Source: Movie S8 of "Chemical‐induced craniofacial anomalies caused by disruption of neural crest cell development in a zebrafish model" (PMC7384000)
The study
The authors expose wild-type zebrafish embryos (RIKEN WT) to 12 chemicals known as teratogens in mammals, and examine the craniofacial cartilage, eyes, otic vesicles, heart and gene expression.

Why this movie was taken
It belongs to a set with one movie per treatment plus controls (E3 medium and DMSO vehicle), used to examine heart shape and movement at 72 hours post fertilization (hpf). This embryo was treated with warfarin (60 µM in the exposure experiments; solvent DMSO). Embryos were dechorionated, exposed from 4 hpf, and the solution was replaced daily. For the control movie the paper states embedding in 3% methylcellulose and recording under a stereomicroscope; the same is presumed here. Bright-field, single panel, no fluorescent marker; colours are not reporters. The head is at the left. The zebrafish heart has one atrium and one ventricle. Heart rate was counted in a 10-second window. Frame interval and scale are not given; there is no printed clock or scale bar, and many frames are repeats.

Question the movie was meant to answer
What do the heart's shape and beating look like in a warfarin-treated embryo at 72 hpf?

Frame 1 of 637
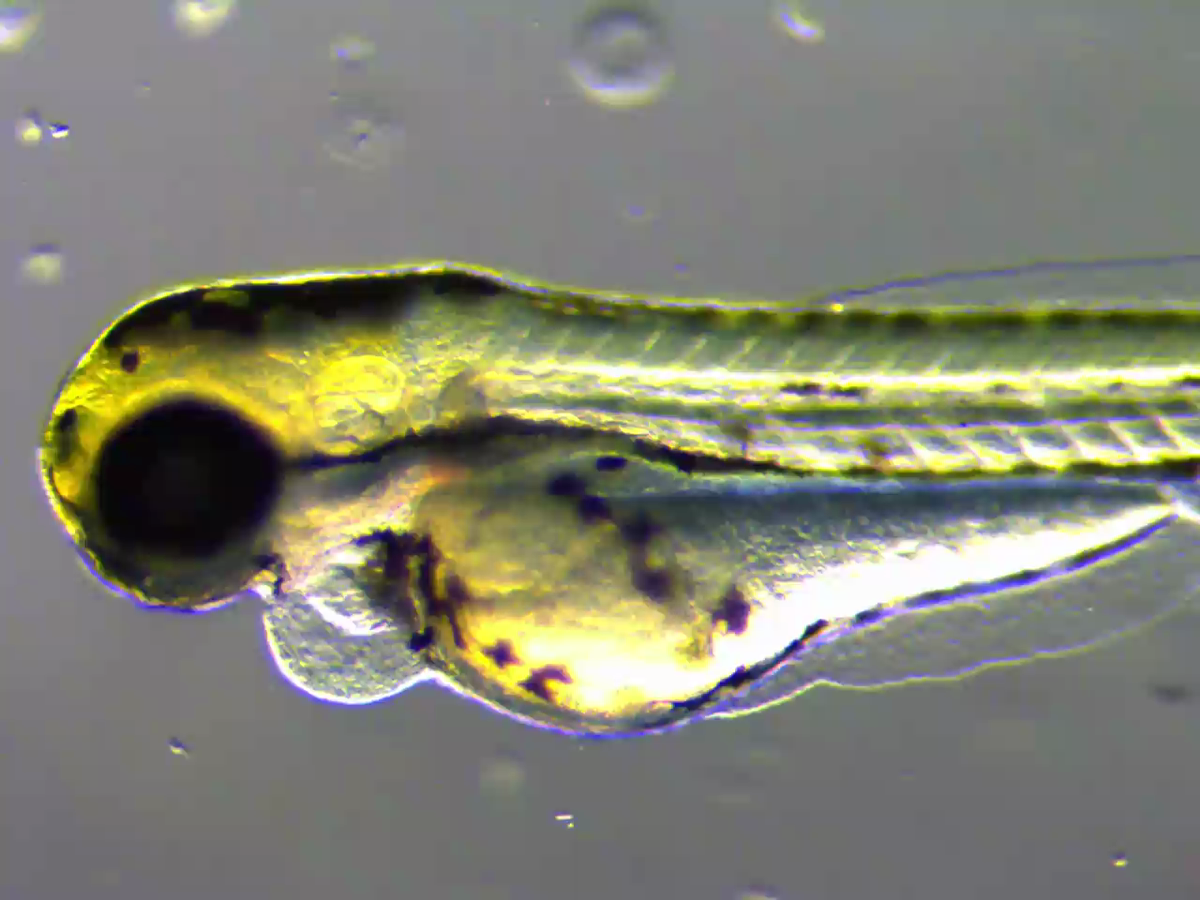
The embryo's heart, one atrium feeding one ventricle, lies beneath the head and just in front of the yolk, enclosed in the pericardial sac. Normally, venous blood crosses the yolk into the atrium, atrial and then ventricular contraction push it forward, and the outflow tract sends it to the arch arteries and aorta. By 72 hpf in untreated embryos, the chambers have looped to lie nearly side by side within a snug pericardium. Warfarin blocks vitamin K recycling and so the gamma-carboxylation of clotting factors and matrix Gla protein; the movie asks whether heart shape and beating survive this exposure.

Here the pericardium is distended into a rounded, translucent bulge below the throat, consistent with fluid accumulation (oedema). The cardiac tissue appears confined to its upper part, near the yolk, though I cannot yet separate the two chambers. A faint reddish patch above the heart probably marks blood. The lower jaw barely projects beyond the eye, suggesting poor craniofacial growth, although general delay could contribute. The trunk looks better preserved: regular muscle segments, a straight axis and a continuous fin fold argue against wholesale failure of body patterning. A single frame cannot show whether the heart is beating or moving blood.

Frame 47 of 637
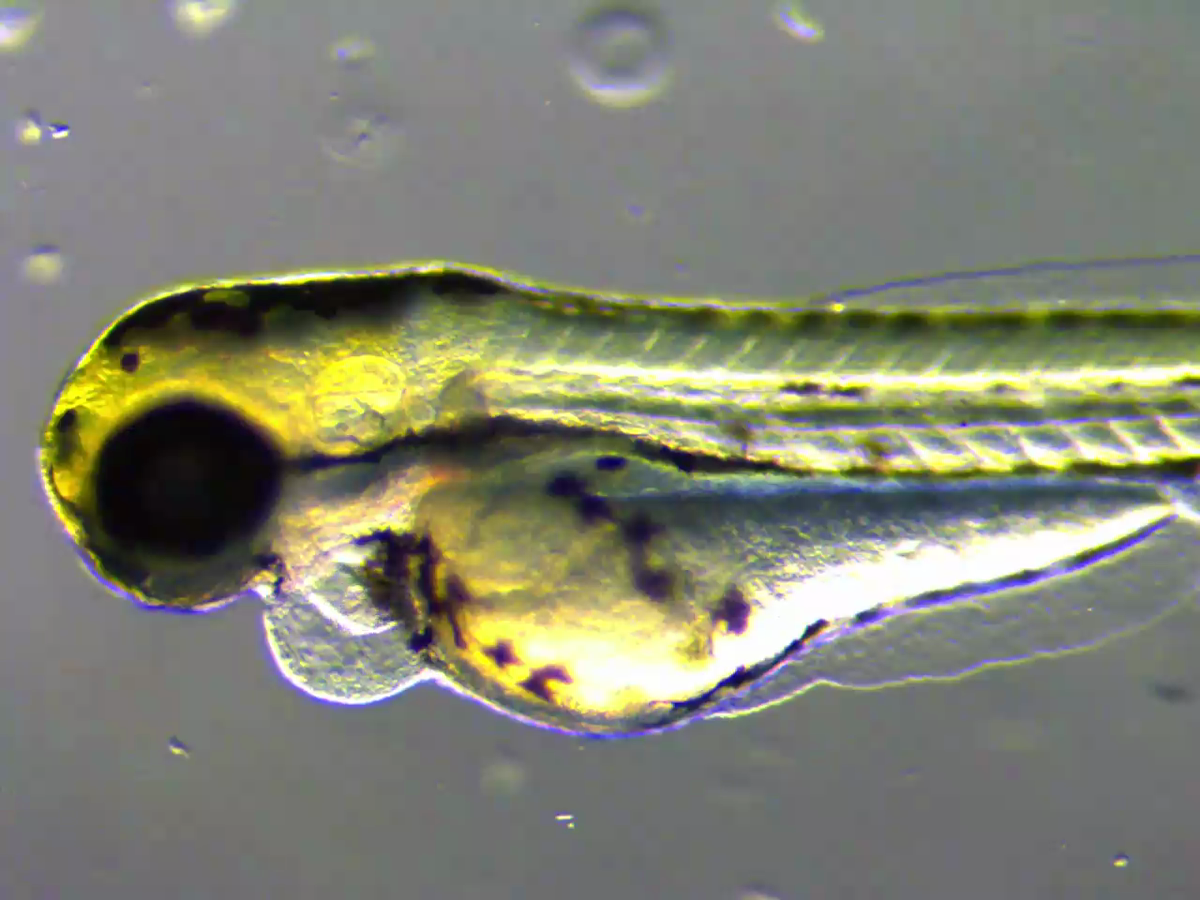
The heart is beating. Its myocardium repeatedly changes shape while the eye, ear, trunk muscle and outer pericardial wall stay in place, so this is local cardiac contraction, not a body twitch. The chamber nearest the throat, probably the ventricle, alternates between a compact, crumpled form and a rounder one. In the current frame its lower wall forms a smooth arc around a translucent interior, probably a relaxed, filling phase. Pacemaker activity and excitation-contraction coupling therefore still operate under warfarin.

The swollen sac keeps its outline, as expected if the heart moves within a retained pool of fluid, and its lower part shows no cardiac tissue. The reddish patch above the heart persists, and I cannot follow blood through the chamber, whose pale lumen may hold few red cells. The strips beneath the notochord, where the aorta and cardinal vein run, flicker faintly while the neighbouring muscle does not, a first hint that blood cells are moving there. Pigment cells obscure the region beside the yolk where the atrium should lie, so atrioventricular order remains unresolved, and without a known frame interval I cannot give a rate.

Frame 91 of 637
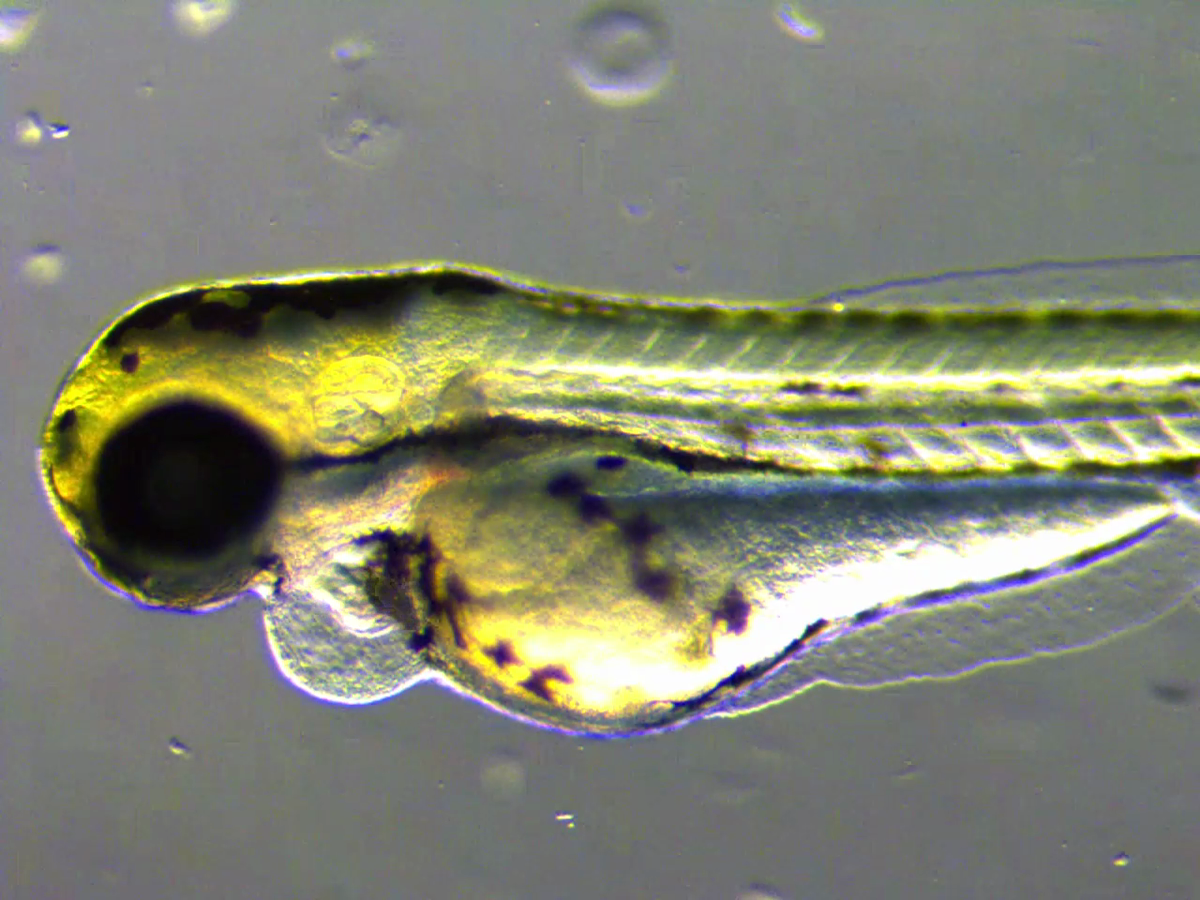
The heart goes through two more cycles and now has the presumed ventricle drawn in, probably late in a contraction. Its smooth, throat-facing wall has moved back toward the yolk, and the translucent interior has given way to a smaller, folded outline. The wall draws in the same way once earlier in the interval, and the chamber passes through rounder shapes between the two, so the heart muscle is relaxing and re-contracting rather than staying shortened. Calcium release and reuptake in the cardiomyocytes, which drive actomyosin shortening and relaxation in other hearts, are therefore probably still cycling.

The pericardial wall does not follow the chamber inward, so fluid fills the space the chamber vacates. The moving wall stays in the upper part of the sac, consistent with a small heart within an oedematous cavity. Warfarin has not stopped contraction, but the oedema could reflect weak output, leaky vessels or poor fluid clearance, and this view does not separate them. The reddish patch does not visibly shift with the beat and the atrium remains hidden, so atrioventricular timing is unproven. The flicker beneath the notochord goes on, but image noise is too high here to tell whether it is directed flow.

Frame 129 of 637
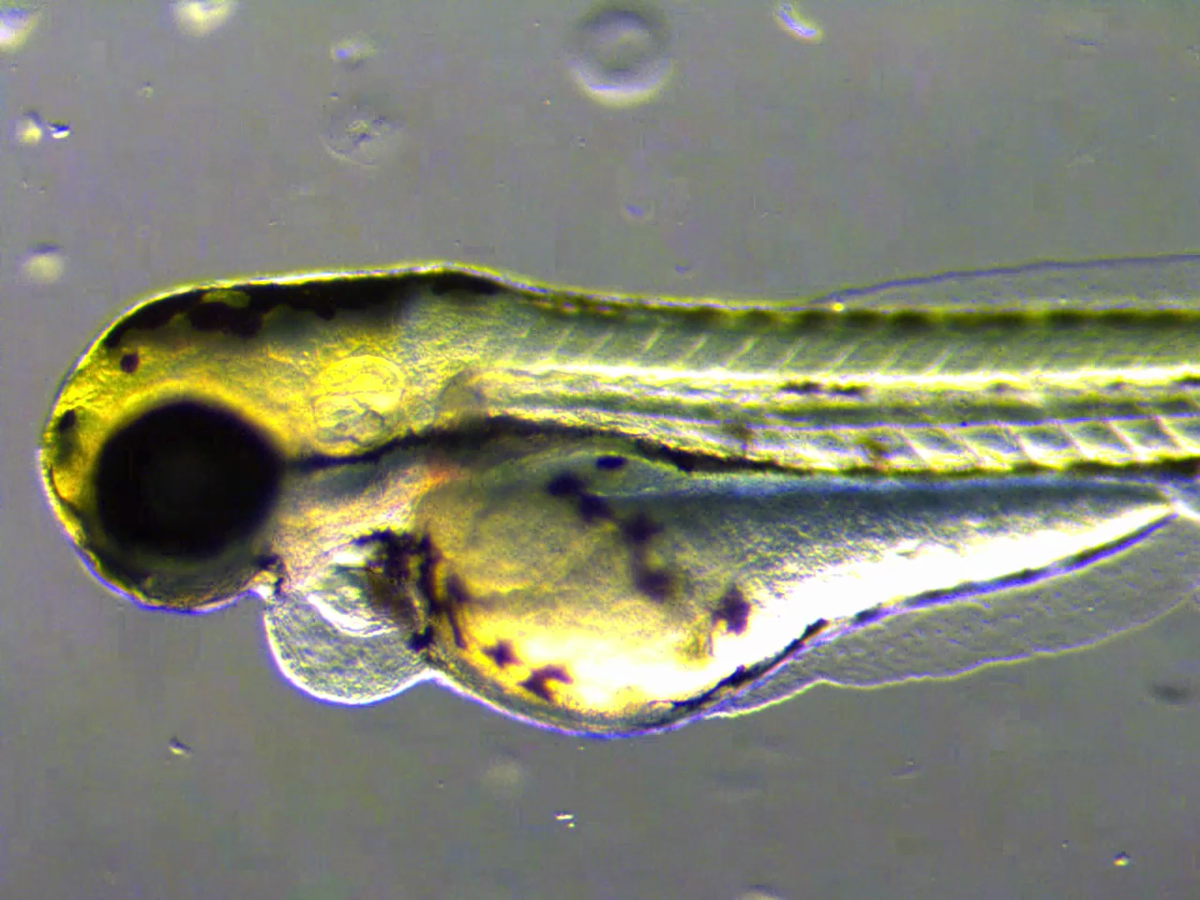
The heart keeps beating without any lasting change in its form. Over the latest cycle the pale chamber nearest the throat shifts its walls and internal folds between broader and more compact shapes, then returns to a compact, bright-rimmed form much like the earlier one. The myocardium is therefore relaxing after each contraction, with no sign here of arrest or progressive dilation. The wall's excursion is small relative to the fluid-filled sac, which could mean a modest stroke volume, although a side view cannot measure output.

The pericardial bulge keeps its size, so the oedema is stable over this short stretch and probably built up earlier in the exposure. The brownish tissue between the pigment cells beside the yolk may be the blood-containing atrium, but I cannot separate its contraction from the neighbouring chamber's. The reddish patch varies only slightly, too little to demonstrate pulsing blood. Atrioventricular order and forward flow remain unresolved.

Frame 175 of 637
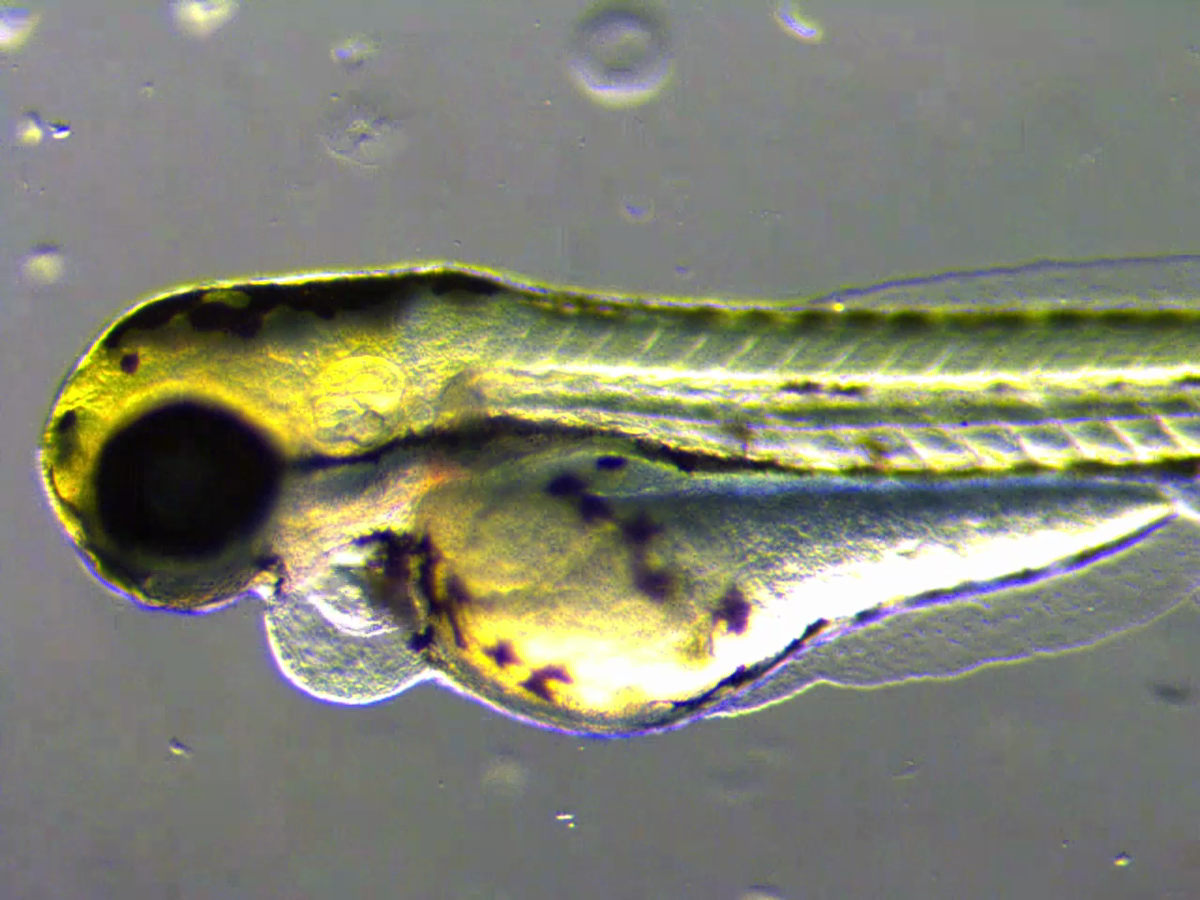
The heart completes two more cycles, each with the same sequence. The presumed ventricle's throat-facing wall draws in, the chamber then springs open within a few frames into a broad, smooth-walled form with a greyish interior, and its bright folds crowd back until it is compact again in the current frame. In the DMSO control, a similarly abrupt step is when red blood enters the ventricle, so the quick opening here probably also marks filling driven by the atrium, although that chamber is hidden.

The tissue between the pigment cells beside the yolk turns greyer during the interval, but it does so once and does not turn brown again when the ventricle shortens. Its tone therefore does not report an atrium filling and emptying. The border between that dark tissue and the ventricle does shift as the chamber opens, which fits an atrium giving up volume but also a ventricle simply expanding over it.

The ventricle stays pale even when broad, so it probably receives few red cells or only a thin layer of blood. The pericardial sac does not change with the beat, leaving the oedema stable.

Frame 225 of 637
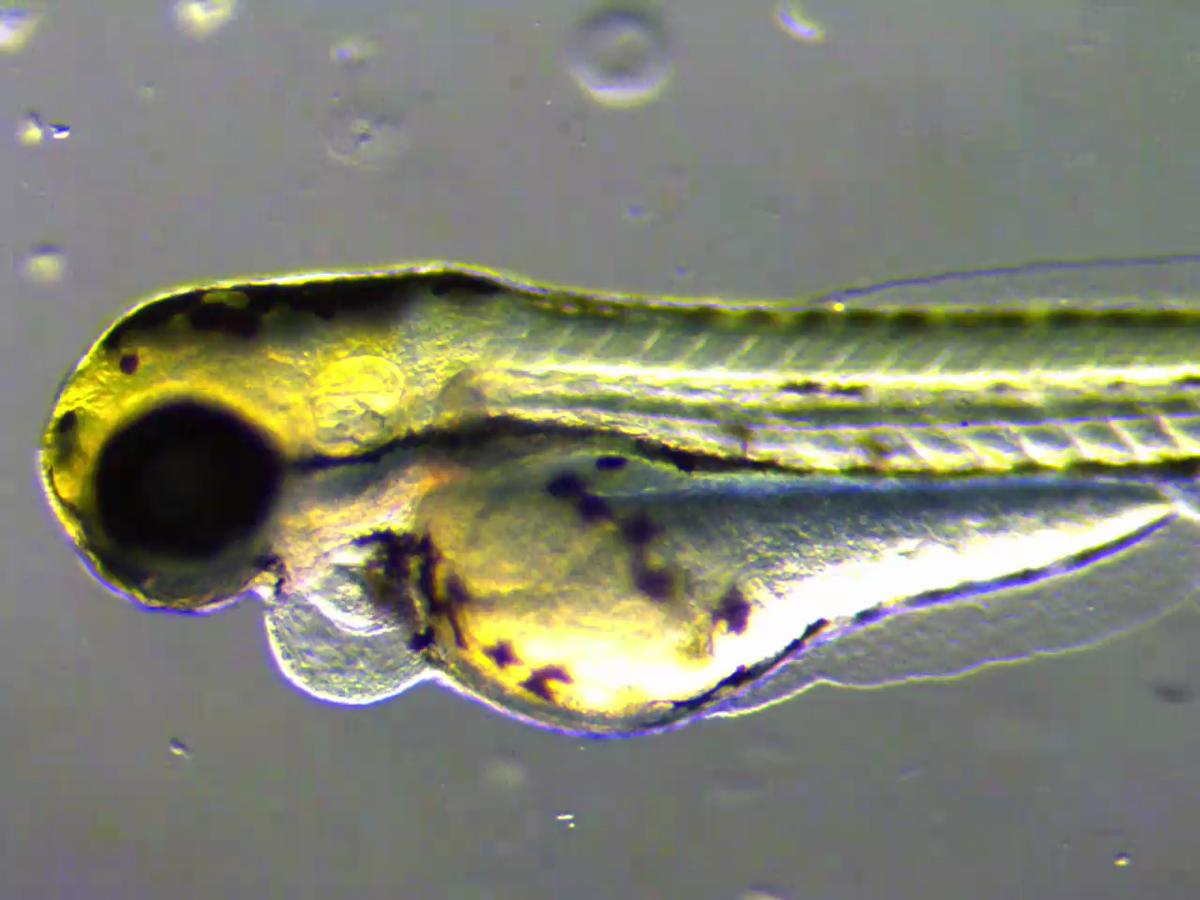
The heart makes two more full cycles and ends close to where it began, so the beat is being sustained without visible deterioration. Each time the presumed ventricle draws in its throat-facing wall, springs open into a broad form, then folds back to the compact shape. The openings now come at a steady spacing of roughly 23 frames, as expected from a working pacemaker. The tissue between the pigment cells shows no repeatable change of tone with the beat, so it says nothing firm about atrial filling.

Blood is moving in the trunk. The strip just above the yolk extension, where the posterior cardinal vein runs, changes constantly while the adjacent muscle and yolk are still, and its texture travels toward the head, the direction of venous return. A beating heart that returns blood this way must be producing some forward flow, even though the reddish patch near the heart does not pulse. The intact eye, ear and trunk muscle cannot show how much flow there is, because zebrafish embryos survive for several days without circulation on oxygen that diffuses in (PMC7969590).

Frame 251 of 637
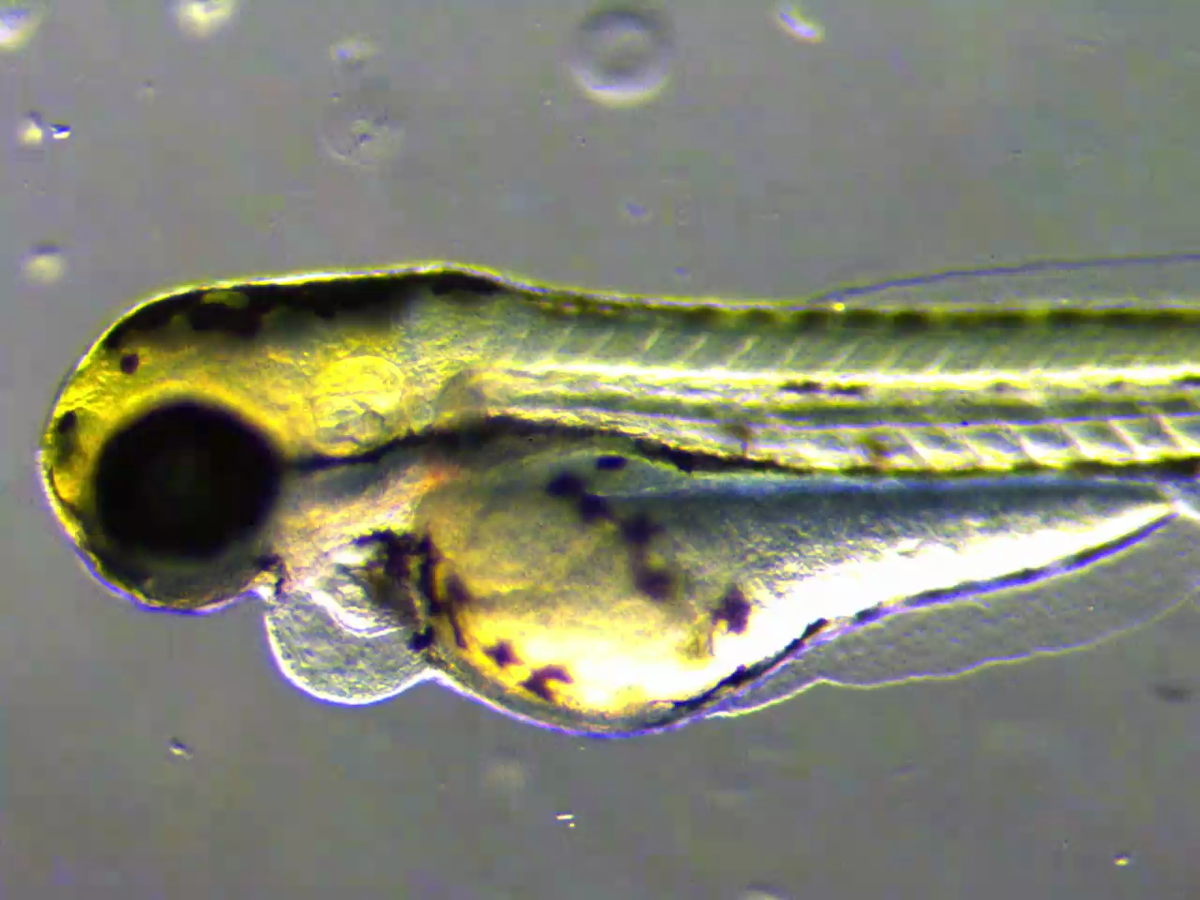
The heart completes another full beat. Soon after the start the presumed ventricle draws in and springs open into its broad, smooth-walled form, then folds up again, and in the current frame its throat-facing wall is starting to draw in before the next opening. Size and timing match the earlier cycles, so the beat is neither weakening nor skipping.

Forward flow is now visible away from the heart. Just beneath the notochord, where the dorsal aorta runs, the texture travels toward the tail, opposite to the headward movement seen in the vein below it, while trunk muscle stays still. Blood is therefore leaving the heart along the aorta and coming back along the cardinal vein, which closes the loop that the pale ventricle and hidden atrium could not show directly. How much is pumped remains unknown.

The oedematous sac keeps its outline. The reddish patch above the heart still does not pulse; it may be blood that moves little, or moves too smoothly to vary with the beat.

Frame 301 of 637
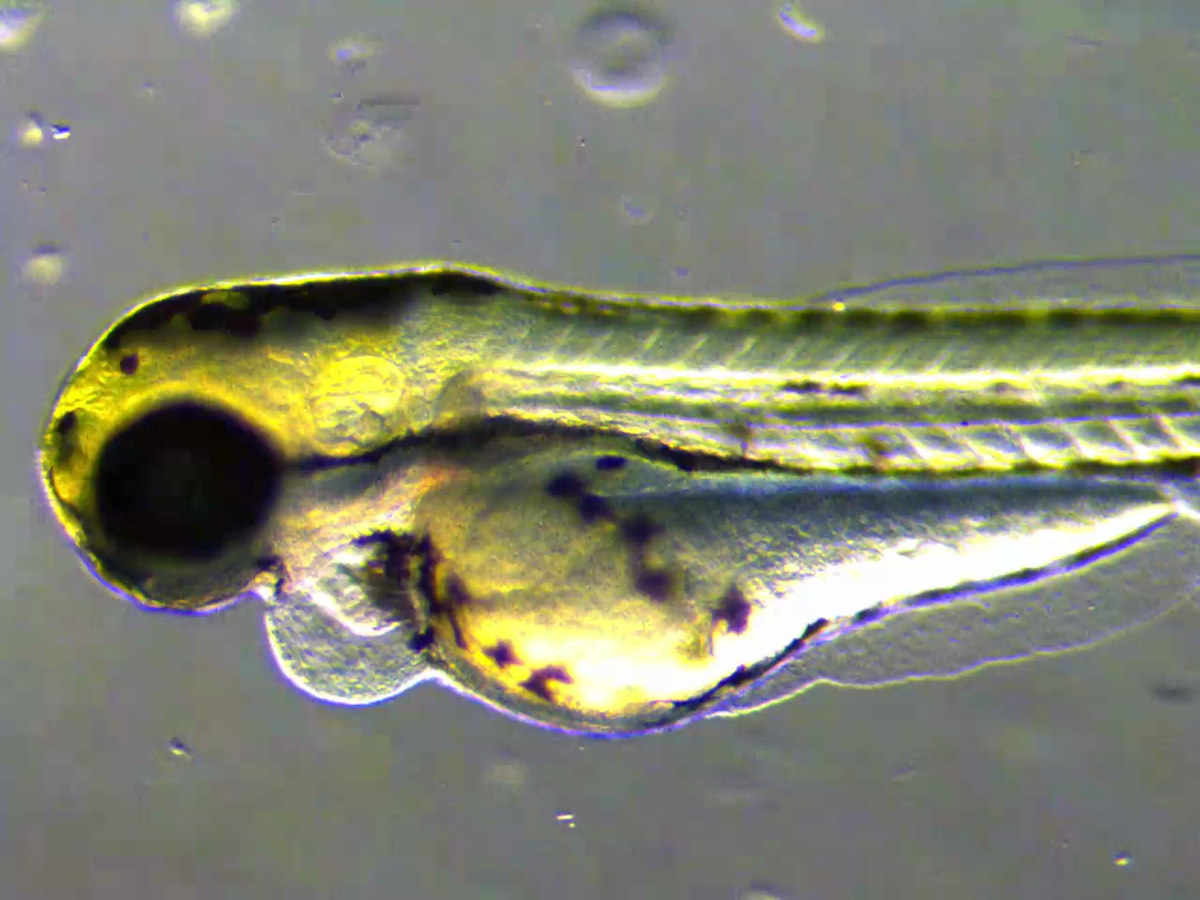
The heart is working at full amplitude and beats about twice here. The presumed ventricle draws in along its throat side, springs open to a broad, straight-walled form around a grey interior, and crumples into bright folds. It then repeats the sequence and is again drawn in at the current frame, just before another opening. The open form is brief, lasting only a few frames, whereas the folded form fills most of the cycle; this is why single moments so often catch the chamber compact.

The bright folds probably represent chamber walls overlapping as the muscle shortens, though a side view cannot separate ventricular wall from the junction with the atrium. The border with the dark tissue beside the yolk shifts toward the yolk whenever the ventricle opens, consistent with an atrium giving way as it empties, but the tissue's tone has no clear pale phase to test this.

Blood keeps moving in the trunk vessels. The oedematous pericardium and the reddish patch hold steady, so the fluid neither builds nor clears on this timescale.

